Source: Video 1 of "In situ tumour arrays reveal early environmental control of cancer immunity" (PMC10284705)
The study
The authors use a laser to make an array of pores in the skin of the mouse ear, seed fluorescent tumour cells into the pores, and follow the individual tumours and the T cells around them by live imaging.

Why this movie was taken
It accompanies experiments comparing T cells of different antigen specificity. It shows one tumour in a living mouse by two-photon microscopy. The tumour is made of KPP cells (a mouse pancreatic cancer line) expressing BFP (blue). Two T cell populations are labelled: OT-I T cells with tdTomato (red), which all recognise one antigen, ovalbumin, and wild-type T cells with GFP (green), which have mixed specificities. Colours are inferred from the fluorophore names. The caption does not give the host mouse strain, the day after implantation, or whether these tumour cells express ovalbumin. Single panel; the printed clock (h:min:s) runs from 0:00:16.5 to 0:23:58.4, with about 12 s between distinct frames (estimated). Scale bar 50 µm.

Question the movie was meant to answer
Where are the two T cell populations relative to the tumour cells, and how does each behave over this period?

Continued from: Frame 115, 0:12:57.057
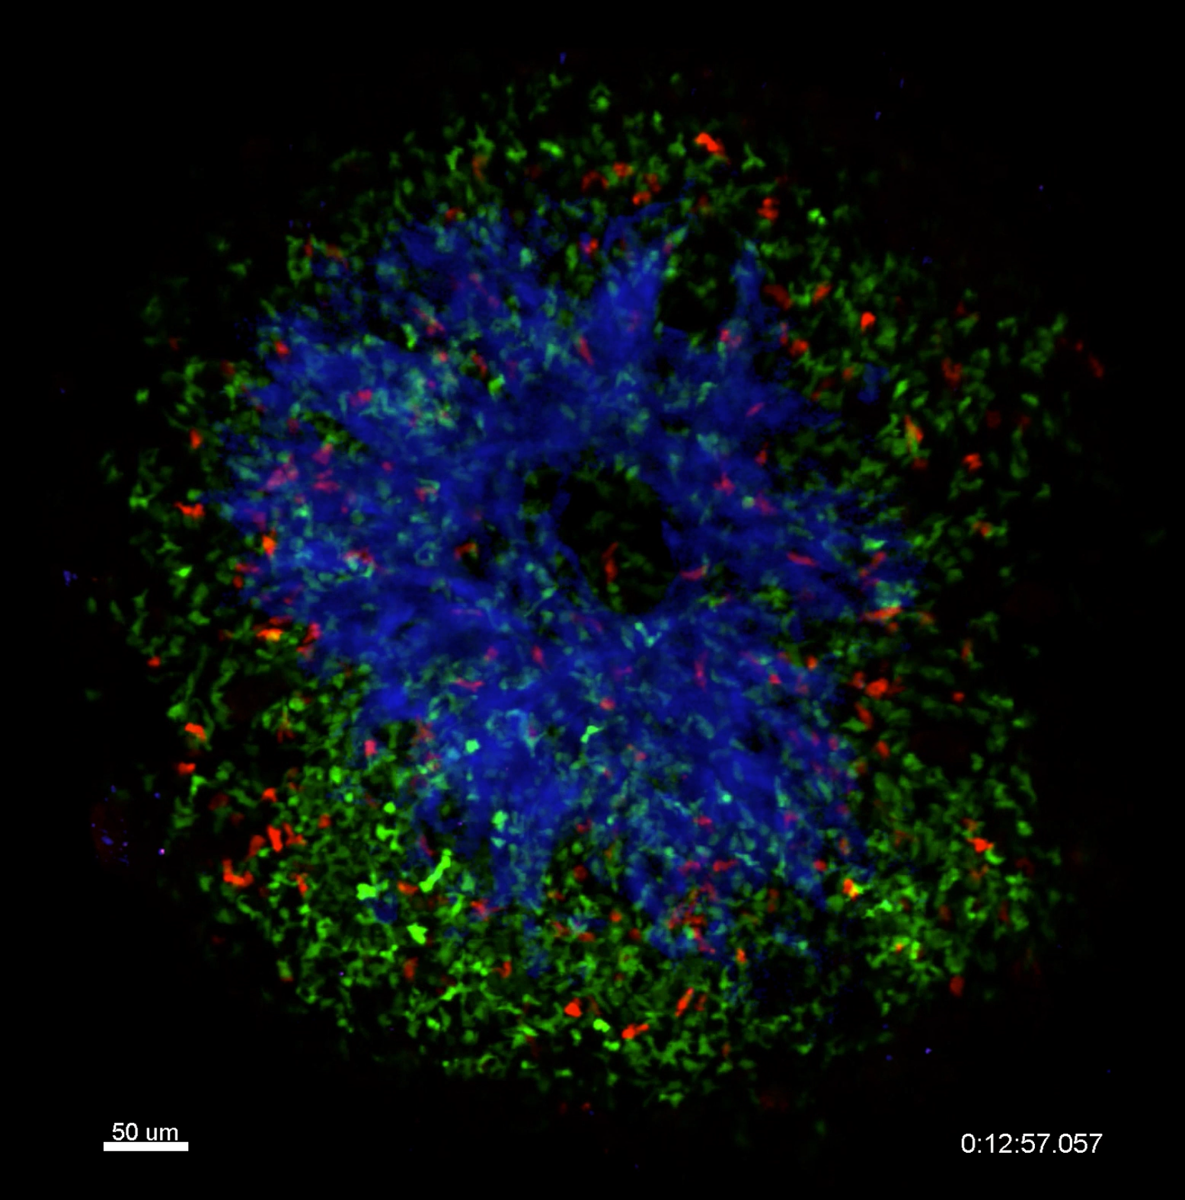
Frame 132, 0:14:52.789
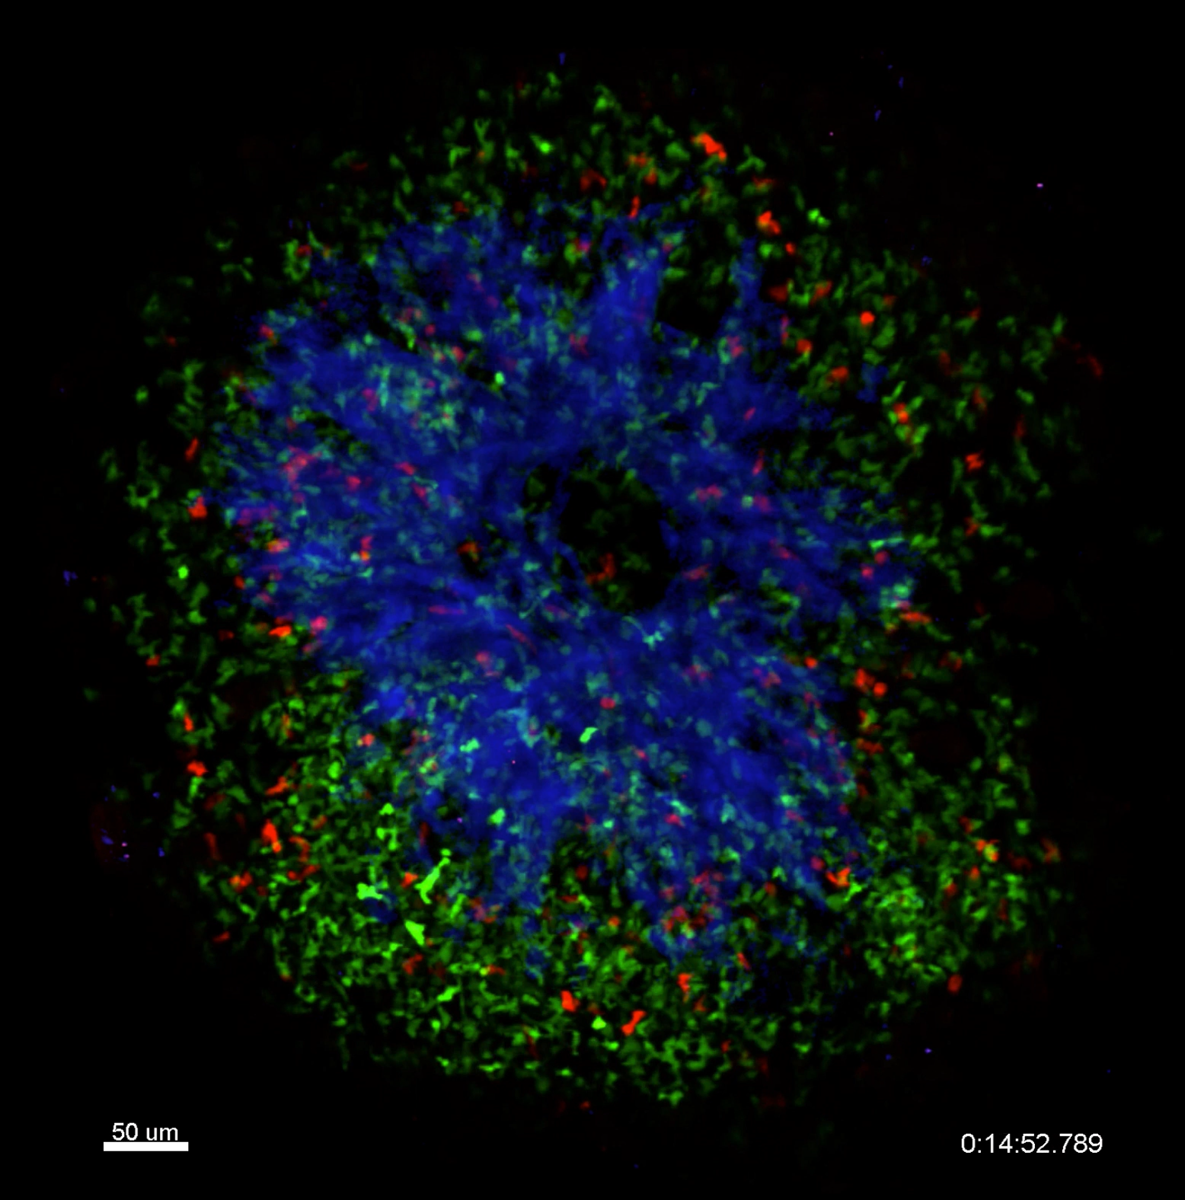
Mixed contacts between OT-I and wild-type T cells keep turning over, and the long-lived pair in the lower lobe has not re-formed. Its OT-I cell still holds its site, while the wild-type cell, still about 20 µm away, has drawn in its extension and become compact. The wild-type cell therefore paused again after leaving, as expected of stop-and-go migration. It need not have been held by its partner.

Elsewhere, overlap is lost within this single roughly 66 s step: in the cuff beyond the gap, an OT-I body now lies about 12 µm from the overlap site, beside a wild-type cell. At the lower tumour margin, another spreads about 8 µm away. A new overlap appears in the nearby outer cuff. These look like chance encounters, or brief stacking in depth, rather than stable partnerships.

The loose OT-I chain in the lower cuff has broken up, while the three bright wild-type cells beside it remain. Inside the KPP tissue below the gap, an upright OT-I body now lies sideways within about 5 µm of its old site, so a cell can turn within dense tumour without travelling. The rim cell and main KPP lobes hold.

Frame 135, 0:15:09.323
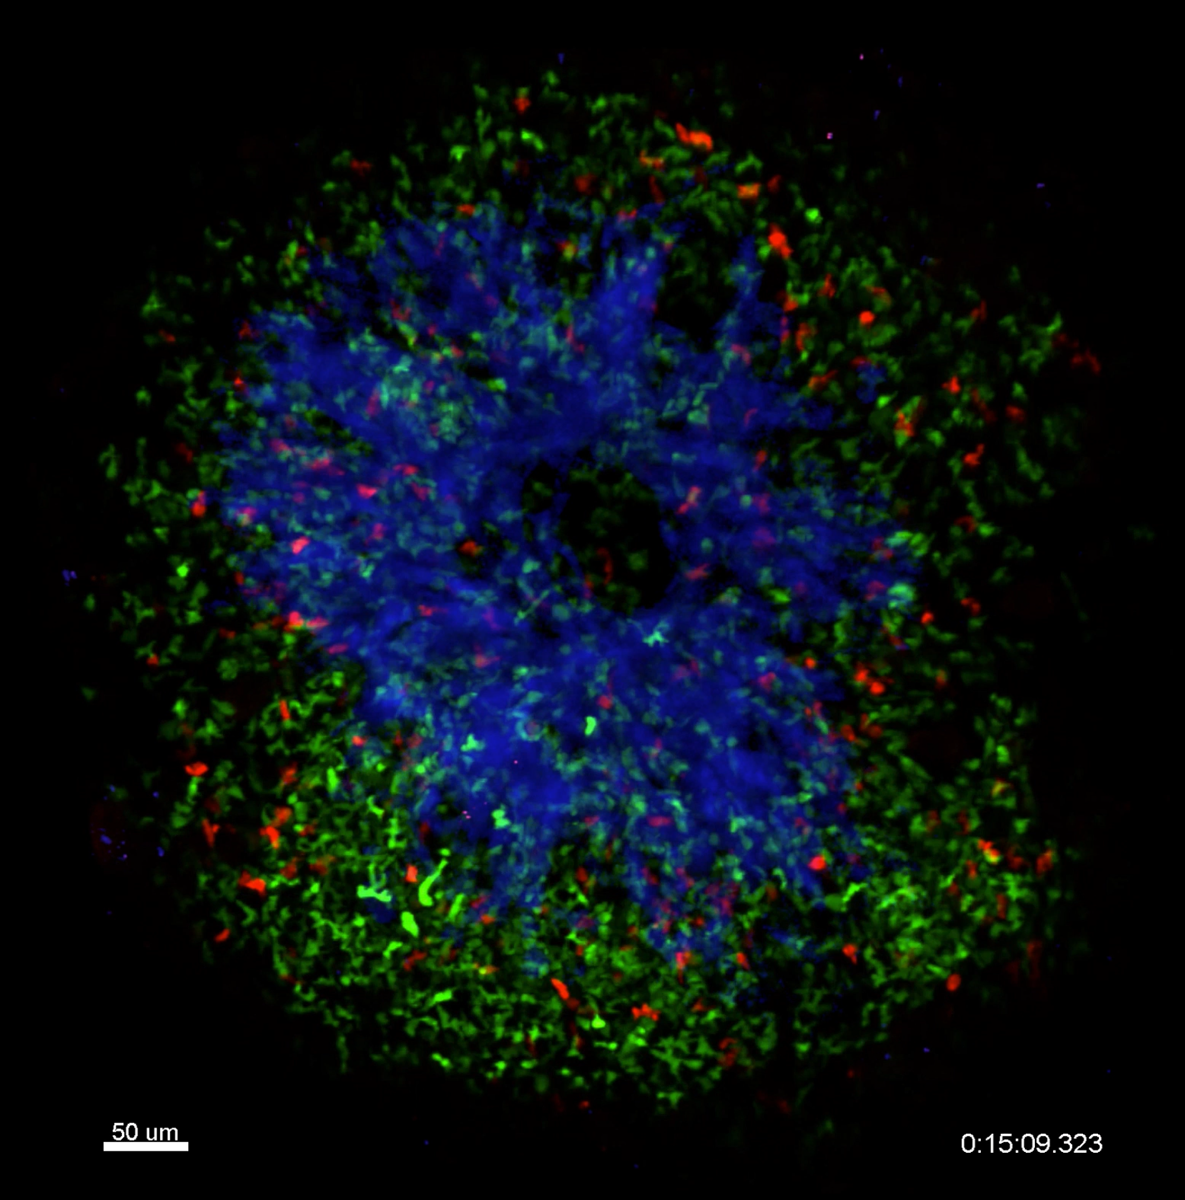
T cells of both populations stay motile, and the former mixed pair shows that their separation was not steady movement apart. The OT-I cell in the lower lobe still holds its site, while the wild-type cell has turned upright and narrowed the gap from about 20 to 15 µm without renewed contact. This could be chance local wandering as easily as attraction.

At the lower tumour margin, an irregular OT-I cell gives way to a compact one about 14 µm farther onto the KPP tissue, probably the same cell rounding as it slows. In the lower cuff, a compact OT-I cell instead draws out into a streak. An OT-I group in the side lobe opposite has loosened, whereas two OT-I cells at the other flank's margin stay together.

The clock advances only 16.5 s, but the image had been repeating; such shifts would imply about 50 µm/min, so the real interval is probably nearer a minute. The rim cell and KPP lobes hold.

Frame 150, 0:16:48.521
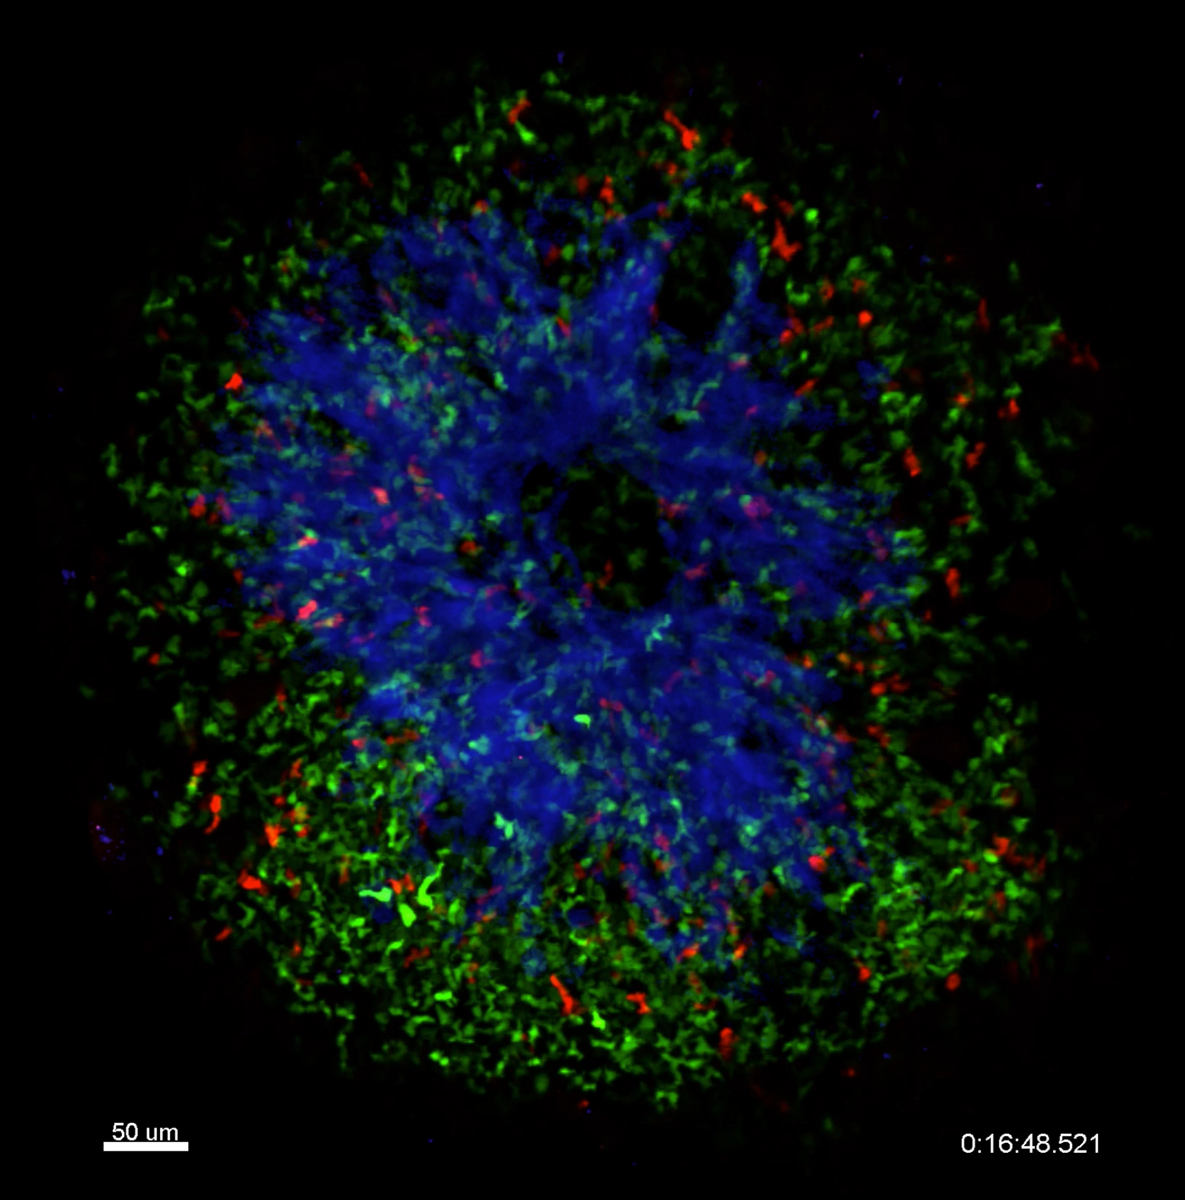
T cells of both populations keep making and losing close contacts within a fixed tumour. In the lower cuff, a compact OT-I cell shifts about 10 µm and becomes irregular, ending up amid the three bright wild-type cells. These reshape too: one loses its forked arm, another shortens, and the third edges toward the group. They could be touching or stacked in depth, and nothing shows that they attract one another.

The former mixed pair still does not rejoin. Its wild-type cell turns sideways again and the spacing widens slightly, supporting local wandering over attraction.

At the side lobe's outer edge, an OT-I cell appears about 10 µm farther onto KPP tissue, while the pair at the opposite margin gives way to one elongated body. The cell on the gap rim and a round OT-I cell in the upper cuff hold.

These changes again come in one step about 66 s after the last, supporting ordinary crawling speeds near 10 µm/min.

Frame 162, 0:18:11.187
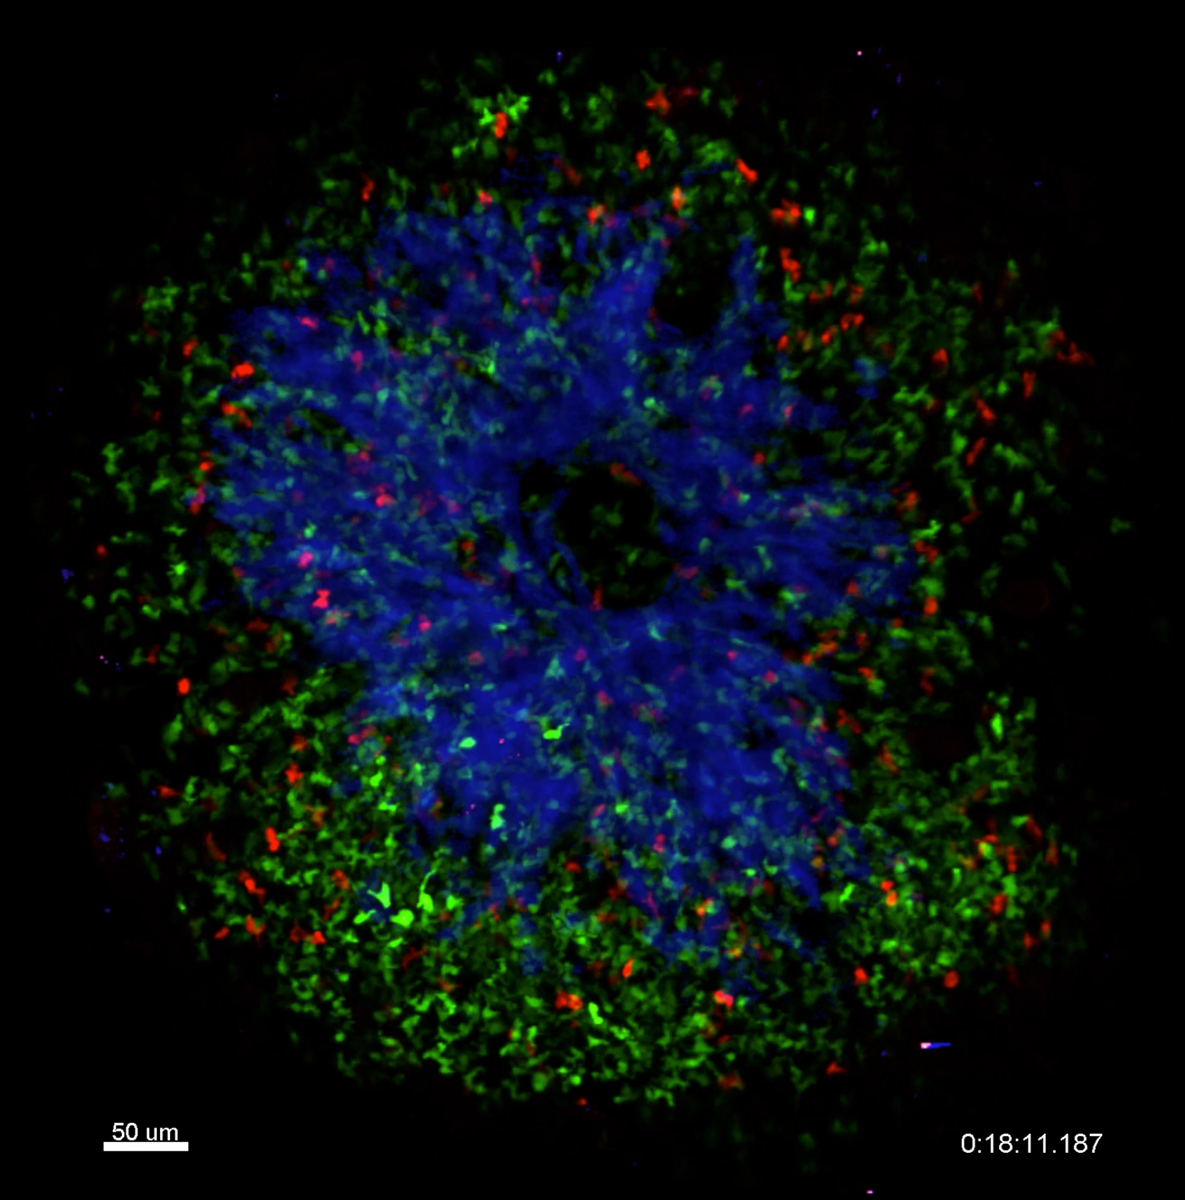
Close contacts are being released again as individual T cells pass through stretch-and-contract cycles, the typical rhythm of amoeboid crawling. In the lower lobe, the former mixed pair's wild-type cell first draws out into a streak, then becomes compact and lobed farther away. It travels about 19 µm in two steps (roughly 9 µm/min) while its OT-I partner appears to stay, so the spacing grows to about 36 µm and lasting attraction looks unlikely.

In the lower cuff, the OT-I cell among the three bright wild-type cells briefly overlaps one of them and is then gone, having crawled off or left the imaged depth, while the trio stays. Nearby, an elongated OT-I cell rounds up almost in place. The round OT-I cell in the upper cuff becomes irregular and shifts about 8 µm, probably ending its pause.

An OT-I cell travels along the gap's upper rim, drawn out parallel to the edge. It appears to advance about 15 and then 24 µm in two steps, faster than most cells here, as if following the tumour border. The branched wild-type cell below the gap is lost, and the cuff looks wider again, so a small depth change probably contributes to what appears and vanishes. The main KPP lobes hold.

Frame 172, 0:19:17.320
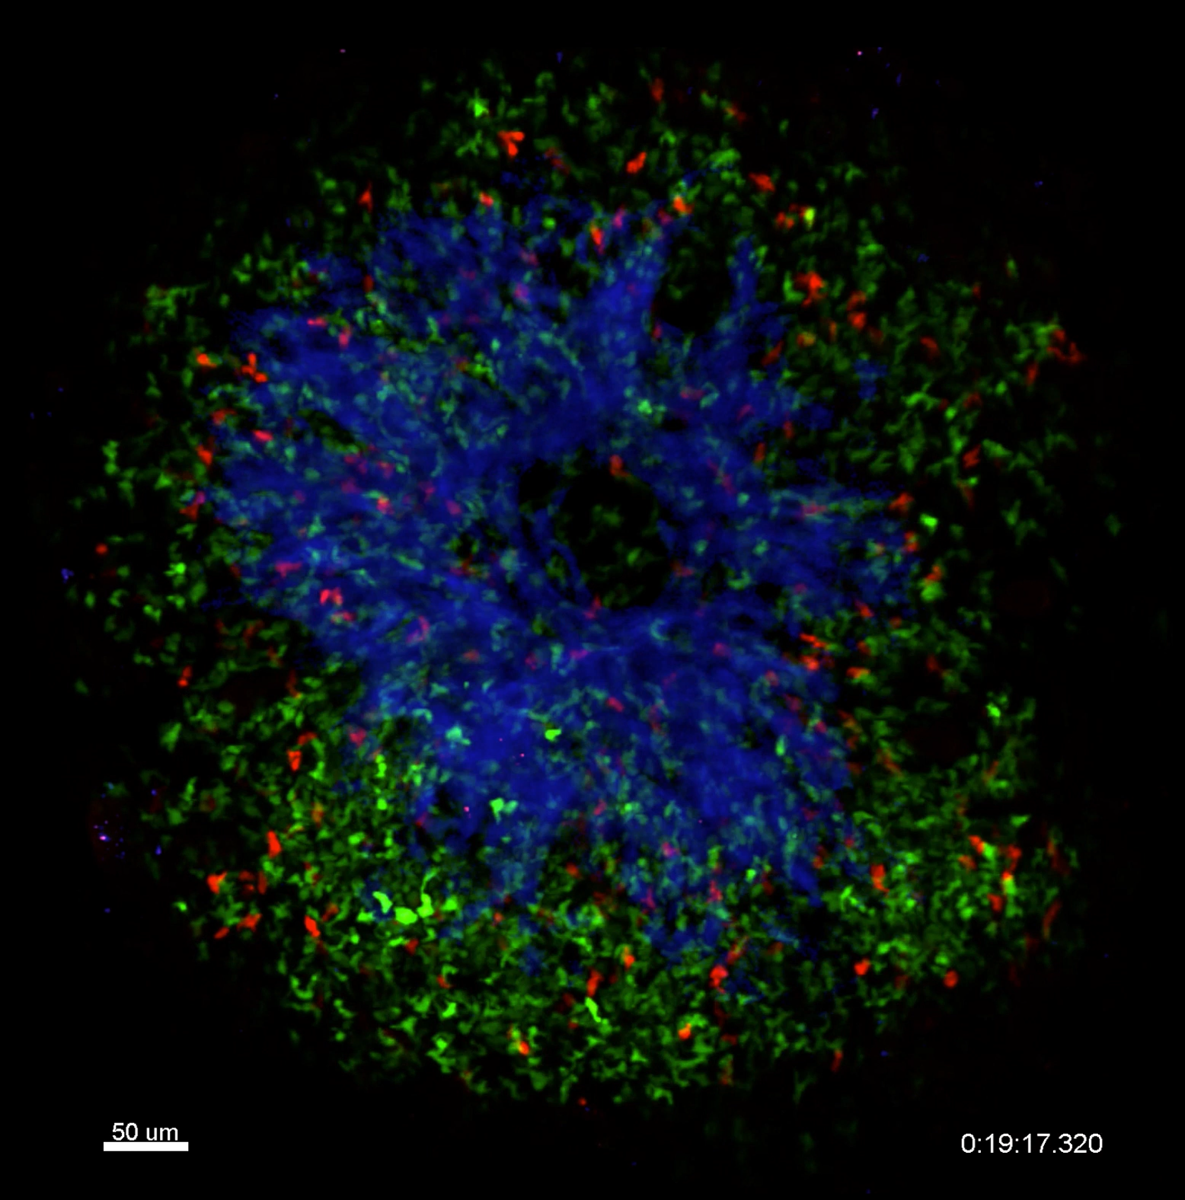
OT-I cells are still exchanging neighbours in the cuff, while some wild-type cells change shape without travelling. In the upper cuff, an OT-I cell that overlapped a group of wild-type cells now lies about 12 µm away, with a forked front, as expected of a cell probing two paths. Nearby, a strung-out set of OT-I cells has become fewer, brighter bodies, probably cells bunching together. In the lower cuff, a clumped OT-I pair is gone; a stretched cell about 20 µm off may be one of its members.

The three bright wild-type cells there keep their sites but pull in their arms and now form an almost continuous chain, so they may be touching. In the lower lobe, another wild-type cell retracts its arm in place. Stationary cells thus keep remodelling.

The main KPP lobes hold. New openings in the lower lobe's BFP signal and dimming of the OT-I cell on the gap's lower rim could reflect a slight depth shift.

